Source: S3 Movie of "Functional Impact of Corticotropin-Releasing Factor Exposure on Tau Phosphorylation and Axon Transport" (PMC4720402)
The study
The authors culture hippocampal neurons from embryonic day 18.5 C57BL/6J mice for about a week, treat them with the stress peptide CRF or with vehicle, and examine tau phosphorylation and the transport of cargoes along axons. Microfluidic chambers separate the axons from the cell bodies.

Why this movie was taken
It is the vehicle control (no CRF) for the mitochondria experiments; its partner movie shows neurons after 2 h of CRF. Mitochondria are labelled with the dye Mitotracker and filmed live in distal axons with a 100x oil objective on an epifluorescence microscope at 37°C. Single panel, one strip of axon; the colours appear to be a false-colour intensity scale (not explained in the paper). Stated imaging rate 1 frame per second for 60 s; the printed clock runs 00:00 to 00:59, apparently minutes:seconds. Scale bar 10 µm. Which end of the strip faces the cell body is not stated.

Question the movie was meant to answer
How do mitochondria behave in axons without CRF: which move, in what direction, how far and how fast, and which stay in place?

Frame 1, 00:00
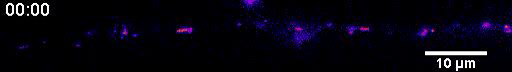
This is a stretch of distal axon, roughly 80 µm long, from a hippocampal neuron given vehicle rather than CRF, and its mitochondria are spread along it as separate units. In axons generally, mitochondria supply ATP and buffer calcium. Kinesin-1, coupled through Miro and TRAK adaptors, carries them away from the cell body along microtubules, while dynein carries them back, and anchors such as syntaphilin hold many in place. Tau binds those same microtubules, so CRF-driven tau phosphorylation might alter this traffic; this control shows the baseline.

Mitotracker marks about a dozen mitochondria or small clusters, with long dim gaps between them where the axon holds little or no detectable mitochondrial mass. The most distinct is a rod about 2.5 µm long, lying along the axon as expected for an organelle aligned with the microtubules; a shorter rod and several dots and irregular clumps lie elsewhere. A bright spot sits within a diffuse haze several micrometres wide, possibly a varicosity or a crossing process, though out-of-focus dye would look similar. Brightness reflects dye uptake, amount of mitochondrion and focus together, so it cannot rank their activity. One frame cannot separate anchored from moving mitochondria, and without knowing where the cell body lies, later movement cannot be called anterograde or retrograde.

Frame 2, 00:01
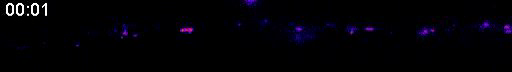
The shorter rod-shaped mitochondrion appears to be under active transport: in one second it moves roughly 0.8 µm along the axon, widening the gap from the clump beside it, which stays put. About 0.8 µm/s is within the range known for motor-driven mitochondria in axons, and because its neighbours hold position, drift of the whole axon cannot explain the step. The longer rod may have shifted a few tenths of a micrometre the same way, but its trailing end also dimmed, so this needs more frames.

The other distinct mitochondria keep their places, perhaps anchored or only pausing. Kinesin or dynein could be pulling the short rod, since the cell body's side is unknown. Mitotracker signal falls along nearly the whole strip at once, which suggests bleaching or an illumination change rather than simultaneous loss of membrane potential or departure of the faint mitochondria.

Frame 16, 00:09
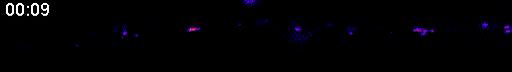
A motor keeps carrying the short rod-shaped mitochondrion along the axon almost without a break: it covers about 8 µm in 8 s, roughly 1 µm/s, always in the same direction. It passes a faint Mitotracker spot that stays where it was, so that spot neither stops it nor is carried along. Such a sustained run suggests one motor type is dominating, rather than kinesin and dynein alternating. By 00:09 the rod reaches a stationary clump and their signals overlap; passing, pausing or docking remain possible, and overlap alone does not show fusion.

The longer rod does move, confirming the earlier hint: both its ends advance about 1 µm the same way, mostly by 00:05, after which it nearly stalls. Brief motor pulls against a tether could explain this. The other distinct mitochondria hold position apart from small wobbles. Their shared dimming around 00:08 partly recovers, so bleaching alone does not explain the signal changes.

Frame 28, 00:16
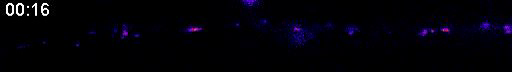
The short rod-shaped mitochondrion passes its stationary neighbours and then pauses, so its meeting with the clump was neither docking nor stable fusion. It overlaps the clump around 00:10, lies over the small spot beyond it at 00:12, and then separates as a similar compact rod, leaving both in place. Its motors keep up about 0.8 µm/s over roughly 4 µm, suggesting that the axon has room for it to slip past, perhaps on a neighbouring microtubule. A very brief membrane contact could still have gone unresolved.

From 00:14 to 00:16 it barely moves, resting about 2 µm past the spot. This abrupt stop could reflect motor detachment, opposing motors, a microtubule end or local calcium acting through Miro; two seconds cannot separate a pause from anchoring.

The longer rod remains nearly stalled, and the other distinct mitochondria keep their places. The faint spots and haze that return at 00:16 come with a general signal rise, so they need not be new arrivals.

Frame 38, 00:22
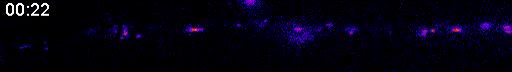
The stop at 00:14–00:16 was a pause rather than anchoring. The short rod-shaped mitochondrion stays put until about 00:18, then a motor restarts it in the same direction. It advances about 0.8 µm by 00:20, hesitates for a second, then steps roughly 1.2 µm by 00:22, while the clump and spot behind it hold position. Interruptions cut its average to about 0.3 µm/s. Motors probably stayed attached or re-engaged quickly, with brief detachment, opposing motors or an obstacle causing the stops. The longer rod creeps about 0.4 µm further the same way, so any tether yields a little.

Near the far end of the strip, behind the short rod, a small mitochondrion that had not moved since the start leaves in the opposite direction, covering about 1.5 µm by 00:19 while its neighbours stay put. It is too faint to follow at 00:20–00:21. At 00:22 a new spot lies about 5 µm from its starting place, beside a resident one. Probably this is the same organelle, carried at roughly 0.8 µm/s, and if so the axon supports traffic both ways. Axonal microtubules are generally known to point one way, so kinesin would be expected to drive one traveller and dynein the other. Haze returning at 00:22 accompanies another general signal rise, so it does not show mitochondria arriving.

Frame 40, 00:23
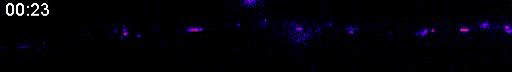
The short rod-shaped mitochondrion is running again rather than making another isolated step: its motors carry it about 1.2 µm further in the same direction in one second, while the clump and small spot behind it stay where they were. That is at least as fast as its first long run, though a single-second step is too short for a precise speed. Fast movement resuming so soon after the stops suggests that the same type of motor still dominates and that the interruptions did not lastingly impair the motors or their track. A cleared obstacle or re-engaged motors would both fit. The rod keeps its compact form and is now roughly 3 µm from the next stationary mitochondrion ahead, a second test of whether it can pass a neighbour.

Near the far end, the small spot that appeared beside a resident at 00:22 has moved about 1.1 µm further in the opposite direction, and the resident has not. This supports a second mitochondrion in active transport, running against the rod at a similar speed.

The longer rod makes no net progress, and the other distinct mitochondria hold position. Mitotracker signal drops across the strip together, so the fading haze does not show mitochondria leaving.

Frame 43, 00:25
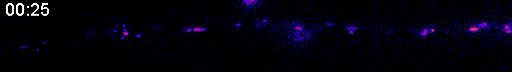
The motors keep driving the short rod-shaped mitochondrion in the same direction, but unevenly: it advances about 0.6 µm by 00:24, then about 1 µm by 00:25. Slowing without a full stop could mean a brief slip, changing numbers of engaged motors or crowding; one-second sampling cannot tell these apart. The rod now reaches the edge of the stationary mitochondrion ahead, which has not been pushed. That neighbour lies slightly to one side of the rod's path, so passing seems possible, as at the earlier clump, but touching signals do not show membrane contact.

The small mitochondrion travelling the opposite way near the far end has nearly stopped, gaining only about 0.3 µm. Its run has covered roughly 6.5 µm since 00:16, and it now rests between two resident mitochondria.

The longer rod now looks like a bright part with a dimmer trailing segment, while its leading end advances only a few tenths of a micrometre. This could be a narrowed region or two mitochondria end to end. Because Mitotracker signal rises along the strip, a dim part may simply have become detectable, so it is not evidence of fission. The other distinct mitochondria remain in place.

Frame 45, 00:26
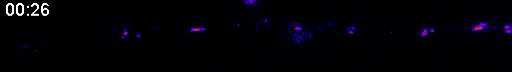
The short rod-shaped mitochondrion is still being pulled forward and now lies alongside the stationary mitochondrion it had just reached. Its brightest part advances roughly 0.7 µm in the same direction, while the neighbour stays in place. Contact has therefore not stopped it at once, as a hard block would. The slightly lower speed fits drag in a crowded stretch, but it is within the earlier second-to-second variation. Their Mitotracker signals now partly merge, which could mean passing side by side, the start of a pause or membrane contact. At the first clump, a similar overlap ended with the rod emerging on the far side.

The longer rod makes no net progress. Its dim trailing segment fades along with the weaker signals across the strip and no separate fragment moves away, so there is still no evidence of fission. The other distinct mitochondria hold position, and the shared dimming does not show faint ones leaving.

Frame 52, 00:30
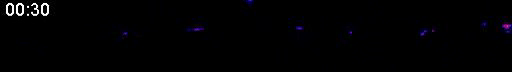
The short rod-shaped mitochondrion passes its second stationary neighbour with its motors still running. It overlaps that neighbour at 00:27, emerges beyond it by 00:28 and is clear by 00:29, leaving it in place. It covers roughly 4–4.5 µm in 4 s, about 1 µm/s in the same direction, without an evident pause. The drag suggested at 00:26 therefore now looks unlikely, and neither resident was a lasting barrier. Parallel microtubules, or room around one track, could allow this; lasting fusion is unlikely.

By 00:30 it reaches the stationary pair at the edge of the strip. The upper member brightens while Mitotracker signal falls elsewhere, which fits the rod lying over it. Passing, pausing and docking are again all possible, and it may soon leave view.

The longer rod makes no net progress, but its trailing part remains visible at 00:30 despite the dimming, favouring a real segment over fading background. The other distinct mitochondria hold position.

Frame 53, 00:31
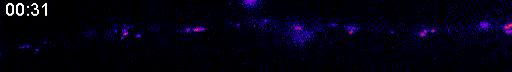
The short rod-shaped mitochondrion probably remains with the stationary pair at the edge of the strip. Their merged Mitotracker signal now reaches the border, and its brightest part lies only about 0.4 µm further on, less than most one-second steps of the last run. The rod may be slowing, or it may already be leaving view while a resident supplies the signal. Because the whole strip brightens in this second, that shift cannot be assigned to one organelle, and a pause or docking is not established.

The longer rod keeps its bright part and its dimmer trailing segment in both the dim frame and this bright one. That strengthens the case for a real segment, either a thinner region or a second mitochondrion end to end, still without separation. The other distinct mitochondria hold position. Faint mitochondria and the broad haze reappear together, nearly all where they were seen before, which fits changing illumination or focus, not arrivals or a sudden rise in membrane potential. One faint spot between the haze and the fast rod's starting clump lies about 0.5 µm further along in the rod's direction than before it was lost from view, perhaps a short pull or wobble.

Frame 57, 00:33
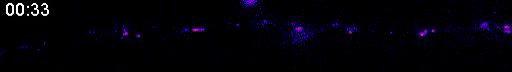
The short rod-shaped mitochondrion has probably been carried out of view past the stationary pair, so the possible slowing at 00:31 was more likely departure than docking. By 00:32 the strong Mitotracker signal touching the border is gone while the longer rod and other residents stay about as bright, so the loss is local rather than part of the shared flicker. By 00:33 two weaker spots remain where the pair sat before, as expected if the rod has slipped by and left them behind. Exit itself is not seen, and defocus of the rod remains possible.

Adding up its steps, the rod covered roughly 23 µm in about 31 s, near 0.75 µm/s including pauses, without a clear reversal. That favours one dominant motor type, kinesin or dynein.

The trailing segment slips about 0.3 µm back from the longer rod and the dip between them deepens, while the rod's leading end holds. The two parts can therefore shift relative to one another. The other distinct mitochondria stay put; the dimming at 00:33 is shared.

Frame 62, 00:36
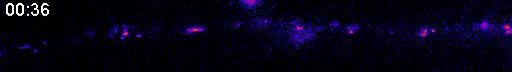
With the fast rod gone, the remaining mitochondria show only small, local movements. The longer rod and its dimmer trailing segment draw together: the segment sits slightly farther back at 00:34, then its gap to the bright part closes by 00:35, while the rod's leading end hardly moves. The segment therefore probably shifts forward by up to about 1 µm, reversing its slip of the previous seconds. A second mitochondrion nudged by its own motors would fit, as would a flexible tail of one tethered mitochondrion. Joined signals do not establish fusion, and the strip-wide brightening at 00:36 widens both.

At the far end, the small mitochondrion that had run against the rod's direction at 00:16–00:24 creeps about 0.5 µm further the same way, while its neighbours hold position. It is far slower than its own run or the rod's, so brief motor pulls or wobble are both possible.

Most distinct residents, including the edge pair, stay put, and the rod does not reappear, which supports its exit.

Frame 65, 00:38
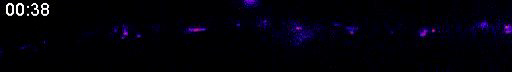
The axon's remaining mitochondria are almost entirely at rest, and no new one enters on a long run over these two seconds. The longer rod stays in place, and its trailing segment remains joined to it even at 00:38, when the Mitotracker signal is low. The gap that closed by 00:35 was therefore probably a real approach, not just the bridging glow of the bright frame at 00:36. Two mitochondria lying end to end or one flexible mitochondrion would both fit, and joined signal still does not prove fusion.

The clumps and spots the fast rod passed keep their positions, as expected for anchored or long-paused mitochondria. Syntaphilin could hold them, but this movie does not label any anchor. The bright spot within the haze stays put while the haze fades along with faint mitochondria elsewhere. This shared decline points to illumination, focus or bleaching, not to mitochondria leaving or a local loss of membrane potential.

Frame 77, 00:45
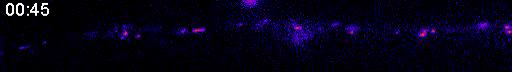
The trailing segment now pulls back from the longer rod, so their join by 00:38 was temporary or only apparent. Its rear end extends backward at 00:40, a gap opens by 00:43, and the segment ends up roughly 1 µm behind its earlier place, while the rod's leading end hardly moves. The gap persists at 00:45 even as Mitotracker signal rises along the strip, so dimming cannot have created it. Having approached and then retreated, the segment is probably a separate mitochondrion worked by opposing motors, or held by an elastic tether that recoils. A thin, undetected bridge remains possible, and because a similar gap existed earlier, its return does not establish fission.

The faint spot behind the first clump the fast rod passed, which had held still since the start, moves about 0.8 µm in that rod's direction, mostly around 00:40–00:41. That is well beyond its earlier jitter of about 0.15 µm, so motors are probably pulling it. At the far end, the mitochondrion that ran the opposite way shifts about 0.6 µm further by 00:39, then stops. The other distinct mitochondria keep their places, and no new long run begins, so most of the pool here stays stationary. The haze strengthens at 00:45 with the rest.

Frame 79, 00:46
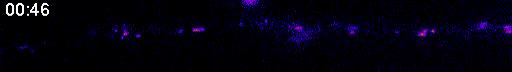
The axon's resident mitochondria stay essentially at rest, and no new long run begins in this second. The one possible movement is in the trailing segment. Its brightest part lies about 0.5 µm farther from the longer rod, which holds both its ends in place, so the gap between them widens a little. That would continue the retreat seen since 00:40 and fits a separate mitochondrion being pulled back by motors or by a recoiling tether. However, Mitotracker signal falls along the whole strip at the same time, and losing the segment's faint front edge could produce part of this shift.

The clumps and spots the fast rod passed keep their positions, still consistent with anchoring or long pauses. The two members of the edge pair are less distinct from one another, but in a dimmer frame this does not show that they met or fused. The haze weakens with everything else while the bright spot within it remains, so no local departure or loss of membrane potential is indicated.

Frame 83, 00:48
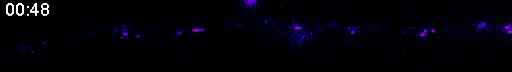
The faint mitochondrion behind the first clump the fast rod passed moves on toward that clump: it advances about 1 µm in two seconds, mostly between 00:47 and 00:48. Its speed in that step approaches a motor run, although it is dim at 00:48, so its exact place there is uncertain. With its start around 00:40, this makes slow, stepwise transport in the fast rod's direction more likely than wobble.

The trailing segment keeps its gap from the longer rod and shifts back by no more than about 0.3 µm, so its retreat has slowed. The gap is present at 00:47 as well as in the dimmer frame at 00:48, so fading of its front edge does not explain it. Weak motor pulls or a tether near the end of its recoil would fit, and the steady rod ahead is still consistent with anchoring.

The clumps and brighter spots the fast rod passed keep their positions. At the far end, the mitochondrion that had run against the fast rod's direction becomes clearer at 00:48 although Mitotracker signal falls elsewhere. It lies where it stopped at 00:39, so this is probably a small focus change rather than an arrival. The haze fades around its bright spot, which stays put, so no departure is indicated.

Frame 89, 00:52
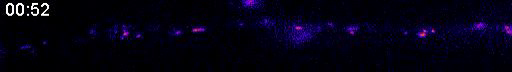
No new long run begins, but slow, local movements continue. The faint mitochondrion behind the first clump that the fast rod passed edges about 0.4 µm closer to that clump. It is clearly visible at 00:52, and this continues in the direction it has taken since about 00:40, which fits intermittent motor pulls. The second resident that the fast rod passed shifts about 0.4 µm the other way, after holding its place for most of the movie. Drift cannot produce opposite shifts in two neighbours, though a brief tug, loosened tether or change in its shape could.

The longer rod holds both ends, and its trailing segment drifts back by no more than about 0.2 µm, with the gap intact even at 00:52, when Mitotracker signal rises throughout the strip. Its retreat has nearly stopped, which still suggests a separate mitochondrion at rest or held by a tether. The other distinct mitochondria stay in place.

The haze strengthens, fades and returns with faint mitochondria elsewhere, while the bright spot within it stays put. That repeated, shared recovery argues against bleaching as the main cause, and against local mitochondrial arrival or a change in membrane potential.

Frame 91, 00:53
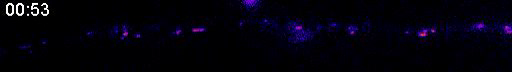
Most of the axon's resident mitochondria remain at rest in this second, and no new long run begins. The longer rod keeps both ends in place. Its trailing segment looks more compact but keeps the gap, with its brightest part shifting no more than about 0.2 µm, so the retreat has not resumed.

The faint mitochondrion behind the first clump that the fast rod passed gains another 0.2–0.3 µm toward it. A single step of this size could be noise, but it adds to roughly 2 µm of advance in the same direction since 00:40, so slow, intermittent motor transport is the better reading. Another faint spot, between the haze and the clump where the fast rod started, may shift about 0.5 µm the same way. Its shape also changes as the signal falls, so transport is not established.

Mitotracker signal drops along the strip, and the haze weakens while its bright spot holds position. This again fits shared flicker rather than local mitochondrial loss or depolarisation.

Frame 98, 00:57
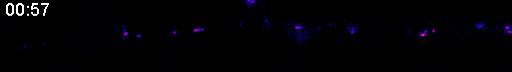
The trailing segment slips backward again, so the stall since 00:48 was another pause. Its brightest part moves roughly 0.5 µm away from the longer rod between 00:53 and 00:56, then holds at 00:57, while the rod keeps both ends in place. The gap widens even as Mitotracker signal rises at 00:55–00:56, so fading cannot explain it. Small backward shifts separated by rests fit intermittent motor pulling on a separate mitochondrion better than one elastic recoil, though a loose tether remains possible.

The faint spot between the haze and the fast rod's starting clump does not continue the shift suspected at 00:53; it ends slightly back the other way, so that was probably wobble. The faint mitochondrion behind the first clump advances about 0.3 µm more, nearly all by 00:55, and is bright enough at 00:55–00:56 to place with confidence. Its slow approach to the clump therefore continues, more slowly than before.

The other distinct residents stay put, and no long run begins. Haze and faint mitochondria strengthen and then fade together at 00:57, so their disappearance does not show departure or depolarisation.

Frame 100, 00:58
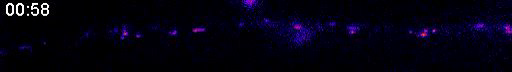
The axon's resident mitochondria stay at rest in this second, and no new long run begins. The longer rod holds both ends, and its trailing segment keeps the gap, with a backward shift of no more than about 0.2 µm. The segment's latest slip has therefore paused again, and the gap's persistence as Mitotracker signal rises supports a separate mitochondrion, with intermittent motor pulls still a reasonable guess.

The faint mitochondrion behind the first clump the fast rod passed is clear again, about 2 µm short of that clump. It has come about 3 µm toward it since 00:38, near 0.15 µm/s on average. That is far slower than the fast rod but sustained in one direction, so it is a slow mover rather than a wobbling resident. Faint mitochondria elsewhere and the haze strengthen together, while the bright spot within the haze stays put. This again fits shared illumination or focus changes rather than arrivals or a rise in membrane potential. A weak signal at the border behind the fast rod's path also returns, as in earlier bright seconds, so it is probably a resident at the edge rather than an entering mitochondrion.

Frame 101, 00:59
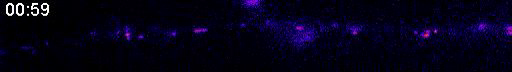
The axon's mitochondria end the minute mostly at rest relative to one another. Nearly all of them, together with the haze and the bright patch lying off the axon's line, shift about 0.3–0.5 µm the same way in this second. Motors acting on separate organelles would not move everything together, so this is probably stage or whole-field drift. Against it, the trailing segment's gap from the longer rod changes by no more than about 0.4 µm, and the slow mover behind the first clump may gain another 0.3–0.5 µm. The weak signal at the border does not advance, so an arrival remains unsupported.

Over the minute, this vehicle-treated axon shows traffic both ways among about a dozen mitochondria or clusters. One rod travels roughly 23 µm with pauses, and one small mitochondrion near the far end probably runs about 6.5 µm the opposite way at 00:16–00:24. A faint one creeps about 3 µm in the rod's direction from about 00:40, and the longer rod and its trailing segment shift locally. The rest are probably anchored or in long pauses. Without the cell body's side, anterograde and retrograde cannot be named, and one axon cannot define the control mobile fraction.

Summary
In axons, kinesin and dynein carry mitochondria along microtubules, while anchors hold many in place to supply ATP and buffer calcium locally. In this vehicle-treated axon, one short rod-shaped mitochondrion travels far. It runs at about 0.8–1 µm/s until 00:14, pauses until 00:18, restarts unevenly, passes a second neighbour at 00:26–00:29 and probably leaves view by 00:32–00:33. It covers roughly 23 µm one way, averaging about 0.75 µm/s, so one motor type probably dominates. Near the far end, a small mitochondrion leaves its resting place at 00:16 and probably runs about 6.5 µm the opposite way by 00:24, so traffic goes both ways.

The longer rod creeps in the fast rod's direction, gaining about 1.7 µm by 00:23 and slightly more by 00:33, then holds. A dimmer segment behind it joins it around 00:35–00:38, then slips backward from 00:40. A faint mitochondrion behind the first clump, still until about 00:38, creeps about 3 µm in the fast rod's direction by 00:58. Most others stay put, probably anchored or in long pauses. Shared Mitotracker flicker and a whole-field shift at 00:59 are not mitochondrial behaviour.

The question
This movie answers the question partly. Among about a dozen mitochondria or clusters, two make fast runs in opposite directions, near 0.8–1 µm/s while running, and one creeps at about 0.15 µm/s. The average speeds reported for mouse hippocampal axons are about 0.6 µm/s each way (PMC4865487). The longer rod moves about 2 µm between 00:00 and 00:33, and its trailing segment retreats about 2 µm between 00:33 and 00:59, so whether these and the creeper count as mobile depends on the threshold used. The second resident the fast rod passed shifts back by up to 1 µm over the minute; the rest keep their places apart from wobble and the final drift. Anterograde and retrograde cannot be named without knowing the cell body's side. One axon filmed for a minute cannot give a control mobile fraction or show any effect of CRF.

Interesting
1. The fast rod passes stationary mitochondria (00:10–00:13, 00:26–00:29) without lasting docking. Parallel tracks or spare room beside anchored organelles could allow this. I am confident of the passing, not the mechanism. Super-resolution imaging of microtubules with mitochondria could test it, and photoactivatable matrix GFP would reveal any content exchange on contact.

2. The longer rod advances and its trailing segment later retreats, widening their centre-to-centre spacing from about 2 to 4 µm. Two abutting mitochondria pulled by opposing motors, or division of one, would fit. The separation is fairly sure; fission is a guess. Faster imaging with a matrix marker and labelled Drp1, plus photobleaching one part, could tell whether they share a matrix.

3. Two mitochondria that sat still for many seconds then moved: the far-end one at 00:16, by a fast run against the fast rod's direction, and the faint one near 00:40, by slow creep with it. Release from an anchor or late motor engagement would fit. The movements are fairly sure, although the far-end one is lost from view for two seconds mid-run; the cause is a guess. Imaging syntaphilin with a calcium reporter, and marking the cell body's side, could test what releases them and which motor acts.

